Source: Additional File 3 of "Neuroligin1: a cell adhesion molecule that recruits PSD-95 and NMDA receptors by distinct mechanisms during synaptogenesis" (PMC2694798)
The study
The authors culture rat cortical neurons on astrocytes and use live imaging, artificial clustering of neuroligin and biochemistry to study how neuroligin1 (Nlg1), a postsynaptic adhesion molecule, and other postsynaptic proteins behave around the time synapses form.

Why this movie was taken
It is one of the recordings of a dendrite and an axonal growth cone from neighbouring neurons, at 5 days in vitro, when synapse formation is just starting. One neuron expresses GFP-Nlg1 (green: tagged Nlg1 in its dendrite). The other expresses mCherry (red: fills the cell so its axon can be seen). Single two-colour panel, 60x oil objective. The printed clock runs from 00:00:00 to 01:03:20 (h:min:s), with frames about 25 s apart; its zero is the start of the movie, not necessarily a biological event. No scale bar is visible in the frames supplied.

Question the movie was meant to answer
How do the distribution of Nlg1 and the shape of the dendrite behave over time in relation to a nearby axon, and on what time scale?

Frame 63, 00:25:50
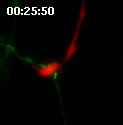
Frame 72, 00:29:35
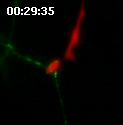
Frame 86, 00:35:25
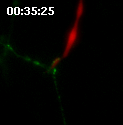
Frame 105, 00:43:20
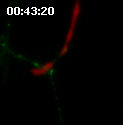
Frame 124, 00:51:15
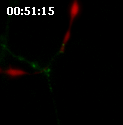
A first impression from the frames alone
The dendrite sends Nlg1 rapidly up the axon on a thin protrusion, against the flow of axonal cytoplasm. Seen: the protrusion roughly doubles its reach between 37:05 and 38:45 while the axonal bulge flows the opposite way. Its Nlg1 condenses into a tip punctum on the bulge by 39:35, and a faint Nlg1 strand still bridges the neck at 43:20-48:45. Known: dendritic filopodia grow by actin polymerization and can contact axons. Inference: the dendrite is not only recruiting Nlg1 to a contact. It seems to use the axon as a track and carry Nlg1 to a new place on it, lying parallel to the axon rather than touching at the tip. Simple towing by axonal bulk fails for this episode, although retrograde flow of the axon surface could still pull the tip.

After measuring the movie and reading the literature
Neuroligin-tipped dendrite filopodium extends along a touching axon
A thin dendrite outgrowth carrying the adhesion protein neuroligin moved about 11 micrometres along a touching axon in two and a half minutes and then partly pulled back; the paper already reports such growth, in its text and in a figure of this same cell.

What drives this outgrowth cannot be tested here: there is no actin, membrane or axon-surface marker, and no second contact movie. What can be seen is one dendritic filopodium at one contact.

Its Nlg1-bearing tip moves from 11 px at frame 88 to 15.5 px at frame 90 and 30.5 px at frame 94, roughly 11-12 micrometres in 150 s on a scale estimated from the paper's bars. A second landmark shows the reference held still. The strand is continuous with the dendrite, and bright axon cytoplasm beyond it carries almost no green. Peak brightness falls as the strand lengthens and recovers by frame 98.

The first reader needs three corrections. The axonal cytoplasm moved oppositely for only about 50 s; during frames 90-94 it stood still and the tip crossed it. The tip then retracted to 22 px by frame 100, and the bright punctum formed during that retraction, part of which may be movement of the dendrite. And the escape from towing applies to this advance alone. The filopodium makes four advances. In the other three the axonal cytoplasm, by some measure, moves the same way; from frame 100 to 125 the tip and the cytoplasm's edge correlate in position at 0.81-0.92. Step-by-step correlation over the whole record is near zero, where a rigid tow would give about 0.77, but that average hides these episodes.

So in 1 of 4 advances bulk towing fails. The dendrite's own growth is the likeliest cause of that advance, at about 55%; a pull by the axon's surface, gripped through neurexin, remains open at about 35% and is at least as likely for the later advances. That the dendrite uses the axon as a track is inference. That it carries Nlg1 to a stable new place is not shown, since the tip keeps moving.

The paper reports the phenomenon. In four of nine contacts a filopodium extended rapidly along the contacting axon with Nlg1 at its tip. Figure 2C shows this very cell before and after the episode, the movie legend names the extension, and Additional File 2B gives a second case. Figure 1 and Additional File 1 show no contact. The other movie cannot test it. A related study reports that NLG-1 stabilises dendritic filopodium-axon contacts.

What is left as new, in the passages read, is small and n=1: a speed, one advance across standing cytoplasm, and a partial retraction with cluster re-formation. I score it as already in the source paper.

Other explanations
1) Axon surface, or retracting axon, pulls the tip through Nlg1-neurexin. For: direction toward the axon's cell body; 3 of 4 advances share direction with axonal cytoplasm, and at 100-125 tip and cytoplasm edge positions correlate at r 0.81-0.92. Speed of 4-5 um/min is plausible for surface flow (established knowledge, not measured here). Against: in 88-94 cytoplasm is not moving with it; the tip also retracts. Cytoplasm is not surface, so not excluded: about 35% for 88-94, and at least as likely as self-driven growth for 100-114 and 143-153. 
2) Bulk towing by cytoplasm as the sole cause throughout. Against: 88-94 (tip +19.5 px, centroid -8.2 px, local shift 0) and no lasting tip advance when the packet left at 80-88 (10.5 to 11 px). For: the later advances. About 5% for 88-94. 
3) The packet's return triggers the advance. For: starts within 25-50 s. Against: n=1, and a brief excursion came while the packet was away. Untested. 
4) Bleed-through, label transfer or a free particle. Against: a check. Below 3%. 
5) A pre-existing filopodium coming into focus. Against: ordered advance over several frames with neighbours still visible; no z-stack to exclude it. About 5%.

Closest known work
Nearest: PMC2694798 (source, opened): same cell, same event. Left as new: speed, cytoplasm movement, partial retraction with cluster re-formation, all n=1. 
PMC3049770 (opened, keyword passages): NLG-1 stabilises dendritic filopodium contacts with DsRed axons. Same: live Nlg1 filopodia on axons. Differs: growth along the axon not described in the passages read. 
PMC4049477 (opened, keyword search only): neuroligin-dependent presynaptic assembly; no relevant passage returned. 
PMC5869020 (not opened): neurexin-neuroligin in Drosophila axonal arbor growth. 
Chen et al. 2010 Neuron: seen only as a citation, not read.

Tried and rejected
My earlier claim that tip and cytoplasm are uncorrelated over the whole record: narrowed, because the later advances go with it. Persistent opposite flow: rejected, packet stationary in 90-94. Bleed-through and duplicate frames: not found. Reference drift: tested with a second landmark, small in 88-94 but 3.7 px in 94-100. Automatic episode finding in a check failed through a coding error and was redone in a check. Local red texture tracking: no step correlation with tip (r 0.01, n=77), but noisy, so weak evidence. Movie S4: no contact.

